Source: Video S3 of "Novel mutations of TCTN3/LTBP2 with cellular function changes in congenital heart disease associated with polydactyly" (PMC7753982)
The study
The authors sequenced the exome of a child with complex congenital heart disease and polydactyly, used CRISPR/Cas9 to put single point mutations, LTBP2 c.2206G>A or TCTN3 c.1268G>A, separately into human pluripotent stem cells (line WA26), and differentiated the cells into cardiomyocytes with a commercial kit to compare them with wild type.

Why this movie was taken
It belongs to a set of films used to follow contraction during differentiation. From the text, it should show cells carrying the LTBP2 mutation (reported as homozygous in the clones) at a later stage, between day 11 and day 13; the exact day is not given, and neither caption nor frames carry a label. Single panel, transmitted light, with no fluorescent marker; the yellow-brown tint is not a reporter. Frame interval, playback speed, magnification and scale are not stated.

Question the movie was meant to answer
At this stage of differentiation, do the cells contract, and if so where in the field, how often and how regularly?

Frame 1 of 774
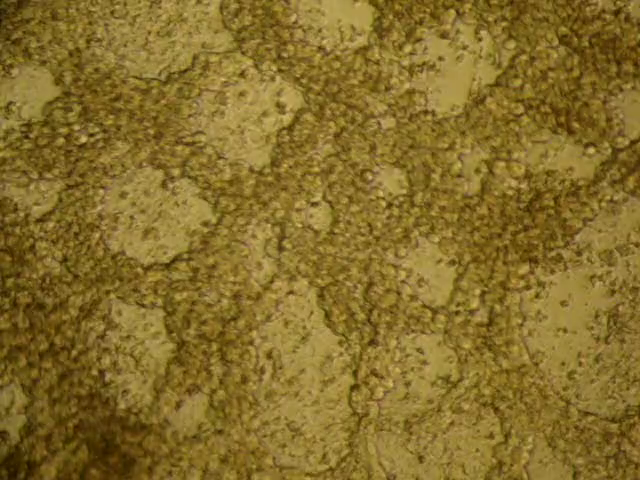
The culture is probably a sheet of human pluripotent cells that have been steered toward cardiomyocytes and, from the text, carry the LTBP2 mutation. It has sorted itself into thick, branching ridges of packed cells around thin patches. The ridges look dark because piled cells scatter and absorb the transmitted light. The patches range from nearly bare to thinly covered by flattened cells and granular material, and rounded bright cells, some perhaps dying or loosely attached, stud the ridges. Nothing here identifies cell type, so which cells are cardiomyocytes is unknown.

In other stem-cell cultures at about this age, immature cardiomyocytes fire spontaneously. Calcium enters, triggers further release from internal stores and binds troponin, so sarcomeres shorten; gap junctions pass the excitation on, and connected cells pull together. LTBP2 is a secreted matrix protein associated with fibrillin microfibrils, so a mutation could act on differentiation or on tissue mechanics, but this film alone cannot separate those or show an effect without wild type.

A single frame cannot reveal beating. The test is whether ridges shorten and relax repeatedly, tugging the margins of the thin patches, and whether distant ridges move together. For now the tissue is continuous enough to carry a shared beat, if its cells are coupled.

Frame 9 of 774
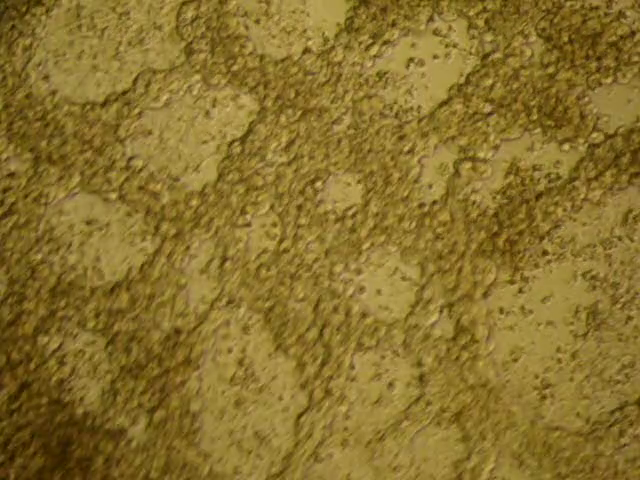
The cell sheet is deforming as one continuous body, which is the first sign here of force acting through the tissue, and this is probably one phase of a beat. Nearly every ridge and thin patch shifts toward the lower-left, densely piled tissue, but those nearer it travel about twice as far as those on the opposite side. The sheet between is therefore stretched, while a thin patch beside the dense area shortens. Stage drift alone would move everything equally, so it cannot explain this gradient, though it may add to it.

The simplest reading is that cardiomyocytes in or beyond the dense region shorten and drag their neighbours through cell junctions and matrix. Recoil after contraction on the opposite side, with this sheet being drawn out, would look similar. The cells do not pause: they first move almost purely sideways, then turn downward and are travelling fastest as the interval ends, so the pull on the sheet is changing direction. Tissue carried along need not be contracting itself, so the shared motion does not prove electrical coupling. Return and repetition would establish beating.

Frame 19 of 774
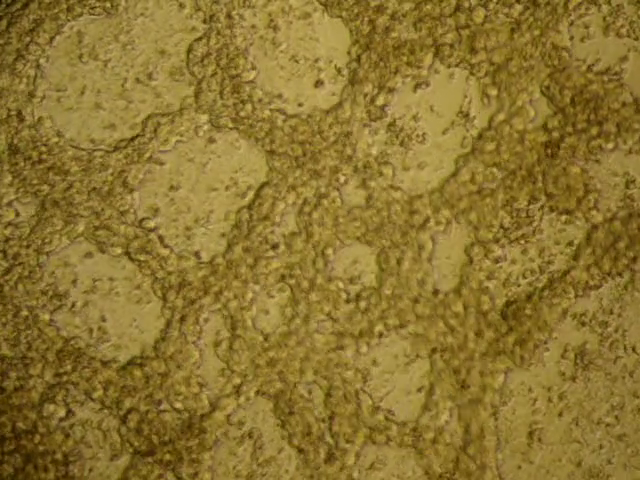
The sheet is still moving as one body and has not returned to its starting position, but the local strain has reversed: the thin patches flanking the dense region, compressed before, lengthen by roughly a third and become rounder. This fits cells around them relaxing, or ridges shortening and pulling the patch margins apart; the frames do not separate these. Movement is fastest at first, then slows, and its sideways component turns away from the dense tissue. The slowing is uneven: the left side has almost stopped descending by the end, while the right keeps going down, so the sheet goes on stretching.

The sheet also slides over what lies beneath it. Beside the large thin area, a ridge margin covers the clear strip on one side of some granular debris while clear floor opens on the other; the debris travels less than half as far as nearby cells. Stage movement may explain part of the broad shift, but not this slip. The sheet is therefore probably loosely anchored here, so pull from contracting cardiomyocytes can carry passive neighbours. The earlier sideways sweep has turned into a downward one without a stop, and one full beat remains undemonstrated.

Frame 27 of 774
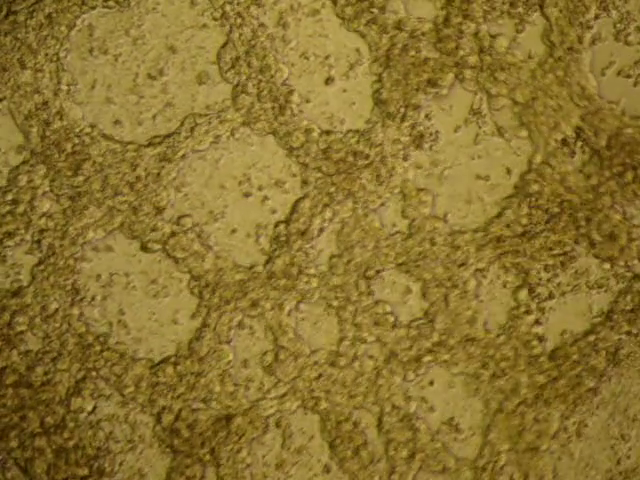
The sheet slides across ground that moves much less, so force within or transmitted by the tissue, rather than stage drift, accounts for most of this interval's movement. Debris in the upper thin patches hardly moves downward and shares only about a third of the cells' sideways travel: one ridge closes over a debris cluster, and clear floor opens on the opposite side. The debris-filled patch further along shows the same uncovering beside its far ridge. The small sideways shift common to this debris could be stage movement or a thin underlying layer being dragged along.

The sheet also stretches. Cells at the left shift sideways only modestly, while those at the lower right move further and also downward, and the patch between enlarges. Downward travel stops before sideways travel does, so the load on the tissue changes direction. Probably cardiomyocytes toward or beyond the lower right shorten, or the dense region at the lower left relaxes and lets stretched tissue recoil; the frames cannot distinguish these. The reversed sideways motion is compatible with part of a beat cycle, but no complete, repeated cycle has yet appeared.

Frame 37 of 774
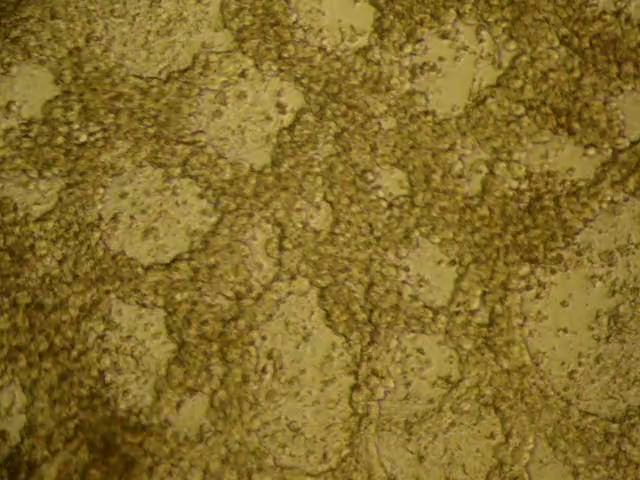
The sheet reverses direction and compacts, the best sign so far of a contraction or recoil phase. It first slides a little further right, then swings sharply upward; this is quickest midway through the interval, then slows as the sideways motion turns back left. Cells on the right travel roughly half again as far as those on the left, and the thin patches shrink: the upper-right one loses about a third of its height, and the distance between two patches below it shortens by about a quarter. Opposite sides of the sheet also draw about a tenth closer together, so the tissue shortens along both axes and loses about a quarter of its area.

Debris in the upper-right patch moves only about a third as far as the cells below it, which close over floor that was bare. Some shared drift is possible, but not the slip or the shortening.

Cardiomyocytes among the ridges are probably shortening and pulling patch margins inward; elastic recoil of tissue stretched earlier would look alike. The reversal strengthens the case for beating, but rhythm needs repetition.

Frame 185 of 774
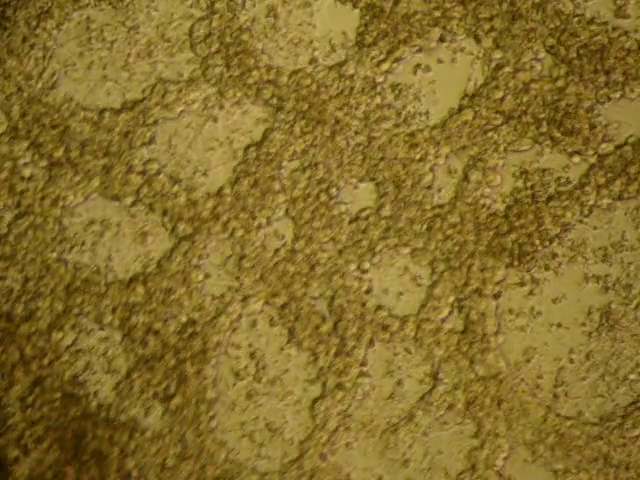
The sheet completes and repeats a cycle, the strongest evidence yet for spontaneous beating by coupled cardiomyocytes. Over about 36 frames the cells sweep toward and past the dense lower-left tissue, cross to the right, swing back up and return almost to where they began. The upper thin patches lengthen by about half at the far point, then shorten again, so the tissue is cyclically strained as well as carried along. The upward swing is fastest, the turn at full stretch slowest, and no long rest is visible.

The earlier movements now read as successive phases of one such cycle. Matching phases have nearly the same ridge layout as before, so the sheet has not torn, detached or remodelled visibly, and its deformation is largely elastic.

The looping path probably means that different regions pull at different times, or that anchorage is uneven. External rocking of a loose sheet is not excluded. Real rate and beat-to-beat regularity remain unmeasured without a frame interval.

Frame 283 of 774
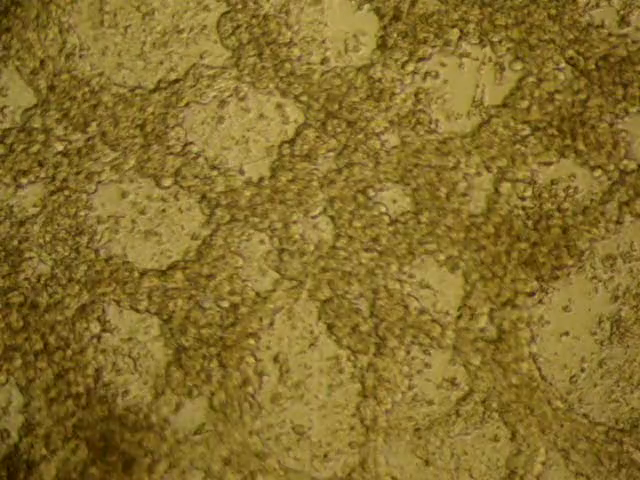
The tissue keeps beating, but each beat is becoming weaker. Upswings now come 34 to 38 frames apart and the latest loop, of about 38, brings the cells back close to their starting place with the same ridges and thin patches intact, so cell-cell and cell-matrix links hold under repeated strain. The upswing on the right, however, carries cells about a quarter to a third less far than in the opening beats. In the beat before last, the right-hand tissue also sweeps more sideways and less downward as it stretches. Rhythm has therefore held better than strength; fewer cardiomyocytes shortening together or a change in load could each do this.

The loop is also asymmetric. The upper-right patch lengthens over about 18 frames, to about half again its length, then shortens by nearly half in about nine. Cells in the right half streak with speed during the upstroke, while those at the upper left stay sharp. Fast shortening followed by slower re-lengthening is typical of cardiomyocyte contraction, as calcium activates sarcomeres quickly and is cleared more slowly. The active cells probably pull from above or within the right-hand ridges, though recoil from a pull elsewhere is possible.

This uneven, local speed makes simple external rocking less likely than I allowed earlier, without excluding it. Which cells pace the beat remains unknown.

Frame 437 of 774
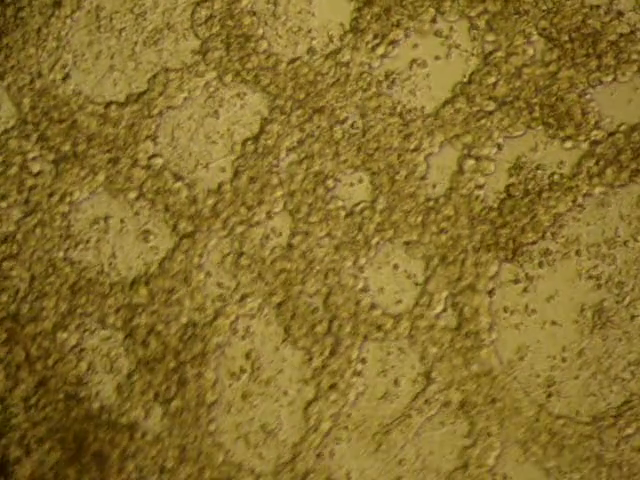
The tissue keeps its pace while its beat weakens further and then recovers. Upswings stay 36 to 38 frames apart, and the ridge and patch layout of frame 283 reappears near 429 without obvious tearing. In the beat near frame 351, however, tissue on the left rises at only about half its opening speed, hardly swings sideways, and peaks about four frames before the right, whose own upswing is about a third shorter than at the start. By about 425 both sides are close to their earlier strength and rise together again. Steady rhythm with changing strength suggests that pacing persisted while fewer cardiomyocytes shortened together, or that two regions slipped out of step and locked again. Both are guesses, and a changed pull from outside the field would look similar.

In the recovered beat, tissue on the left stops descending by about frame 413 and creeps upward, while the upper-right patch descends until about 417 and stays low until about 422. Both sides then accelerate upward together. The lag of several frames therefore belongs to the end of the stretch rather than to fast shortening. That fits slack or elastic tissue transmitting a pull late at least as well as excitation spreading through gap junctions, and it does not locate a pacemaker. Calcium or voltage imaging would separate these.

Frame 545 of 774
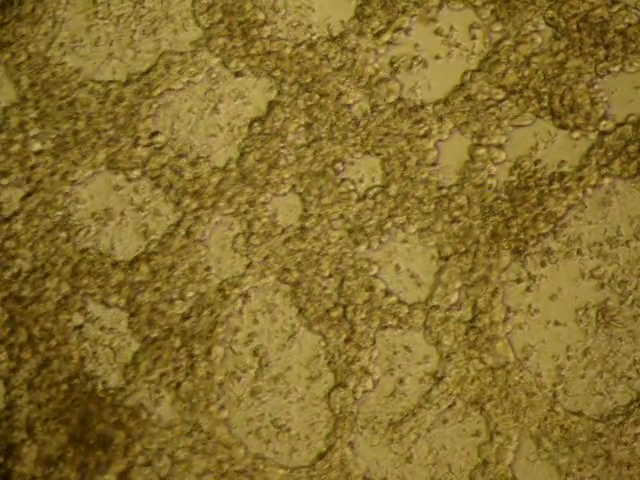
The tissue is still beating three cycles later, its pacing remains steady, and its beat is back to full strength: the cells are carried as far in each upswing as in the opening beats, and the right side no longer lags the left in the fast phase. Frames 509 and 545, 36 frames apart, match almost patch for patch, while frame 437 sits only about two frames further into the cycle than the current frame. The average interval has therefore changed by at most a frame or so, and the ridges have not visibly thinned, torn or peeled away.

The left side now shows the uneven strain seen earlier at the upper right. A thin patch there lengthens by about 40% over 18 frames, then loses most of that in about five, as the upstroke begins. The packed lower-left region is carried out and back too, so it is not a fixed anchor.

Fast shortening on both sides fits widely distributed, coupled cardiomyocytes whose sarcomeres activate quickly and relax slowly. A strong pull from outside the field, stretching passive tissue, remains possible. Steady beating shows that these mutant cells can contract, not that they do so normally.

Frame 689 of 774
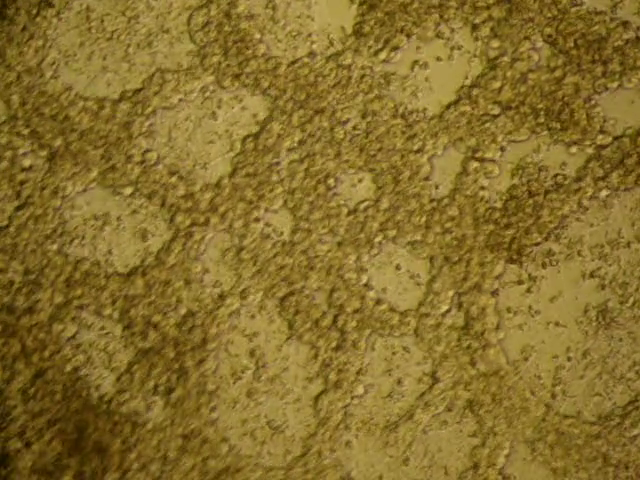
The tissue is still beating after four more cycles, with no sign of fatigue. Its present layout nearly repeats that of 36 frames ago, and the arrangement seen at 545 recurs within a few frames of the time predicted. The average beat is therefore steady to about a frame, and the same ridges and thin patches remain without obvious tearing.

The order of movement also repeats, but it depends on the phase of the beat. Tissue on the left stops descending and starts to creep back while the right side is still moving down, by about four frames. The fast upswing that follows nonetheless begins on both sides within about a frame, and the swing back to the left begins about three frames earlier on the right. The upper-right patch shortens by roughly a third within about five frames, after a much slower lengthening. Because neither side leads throughout, the lag is better explained by uneven anchorage and elastic tissue than by one wave of excitation travelling from left to right, though conduction is not excluded. In another human cardiomyocyte sheet, excitation spread one way while contraction began at several sites (PMC7511828), so motion order is a poor map of conduction. If capture was near 30 frames per second, which is a guess, the rate would be about 50 beats per minute.

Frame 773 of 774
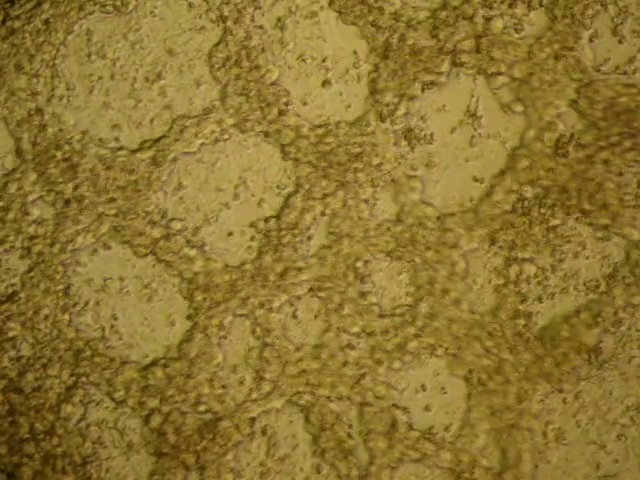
The tissue is still beating as the film ends, and it stops near full stretch. The closing layout resembles that of about 34 to 36 frames earlier, so any quickening is too small to establish here.

The final cycle repeats the established sequence: left-hand tissue begins rising by frame 741 while the upper-right patch is still lengthening. That patch then shortens by about a third over ten frames, mostly in the second half, and lengthens again by more than half over the last 18. Fast shortening and slow recovery remain consistent with cardiomyocyte calcium release and slower clearance.

Beside the large thin area, ridge cells cover granular debris after the upstroke and uncover it as the tissue stretches, so weak anchorage persists.

The whole field moves rhythmically, roughly 21 cycles if none was missed, with similar average spacing. The contracting cells, pacemaker and true rate remain unidentified. Contractility in probable LTBP2-mutant cells is supported, but any defect needs wild-type comparison.

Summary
The tissue is a connected sheet of packed ridges around thin patches that moves in a repeating loop, best explained by coupled cardiomyocytes beating spontaneously. Calcium-triggered sarcomere shortening would supply the force, which cell junctions and matrix pass to neighbours, including passive ones.

From frames 1 to 27 the sheet swept toward the dense lower-left tissue, then down and to the right, stretching as it went; from 27 to 37 it swung back up and lost about a quarter of its area. By frame 185 this was clearly a cycle of about 36 frames. The upper-right patch lengthened slowly (about 18 frames near 283) and shortened in about half that time, fitting fast contraction and slower relaxation. The beat weakened from about frame 200, was weakest near 351, when the left rose at half its earlier speed and peaked about four frames before the right, and was back to full strength by about 460, with little change in rhythm. Ridges slid over debris that traced a much smaller loop, yet kept their layout to frame 773 without obvious tearing. Neither active cells nor pacemaker can be identified, and external rocking or pull from outside the field is unlikely but not excluded.

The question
The movie answers partly. Where: the whole field moves, with local strain on both sides (frames 283, 437, 545, 689), but carried cells need not contract, so contracting sites remain unresolved. How often: there are 21 upswings, on average 35.7 frames apart. The real rate is unknown; 30 frames per second, a guess, would give about 50 per minute. How regularly: no beat is dropped or added, and intervals run from 34 to 38 frames, read to the nearest two frames. Strength is less regular than timing: upswings shrank by about a third at mid-film, then recovered. Rhythmic contraction is strongly supported, but a mutation effect cannot be judged without wild type.

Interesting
Weak anchorage. Ridges repeatedly cover and uncover debris that moves about a quarter to a third as far as they do (frames 19–37, 773), and cells travel several cell diameters. I am confident of the slip, not its cause; the debris may sit on a compliant underlying layer. It could reflect ordinary partial detachment or altered matrix, since LTBP2 is a microfibril-associated matrix protein (PMC5333096). Compare matched wild-type sheets, stain fibrillin and focal adhesions, and measure traction.

A waning and recovery of strength, with a shift in order. The left turns upward about five frames before the right at the end of the stretch, yet the fast upswing is usually simultaneous within about two frames; only in the weakest beats (near 315 and 351) does the left clearly lead it. Two beating regions drifting out of step, fewer recruited cells or a changed load could each do this. I am confident of the weakening, unsure of its origin. Calcium or voltage imaging, with and without a myosin inhibitor such as blebbistatin, would separate excitation from mechanics.

No rest between beats. The sheet lengthens slowly and never stops moving as a whole (frames 185, 283, 773), whereas two companion films, whose genotype and day I cannot assign, pause between twitches. Slow calcium clearance, immaturity or passive recoil of a loose sheet could each explain this. I am sure of the motion, not of slow relaxation. Measure calcium decay and force together in mutant and wild-type cells at a fixed pacing rate.

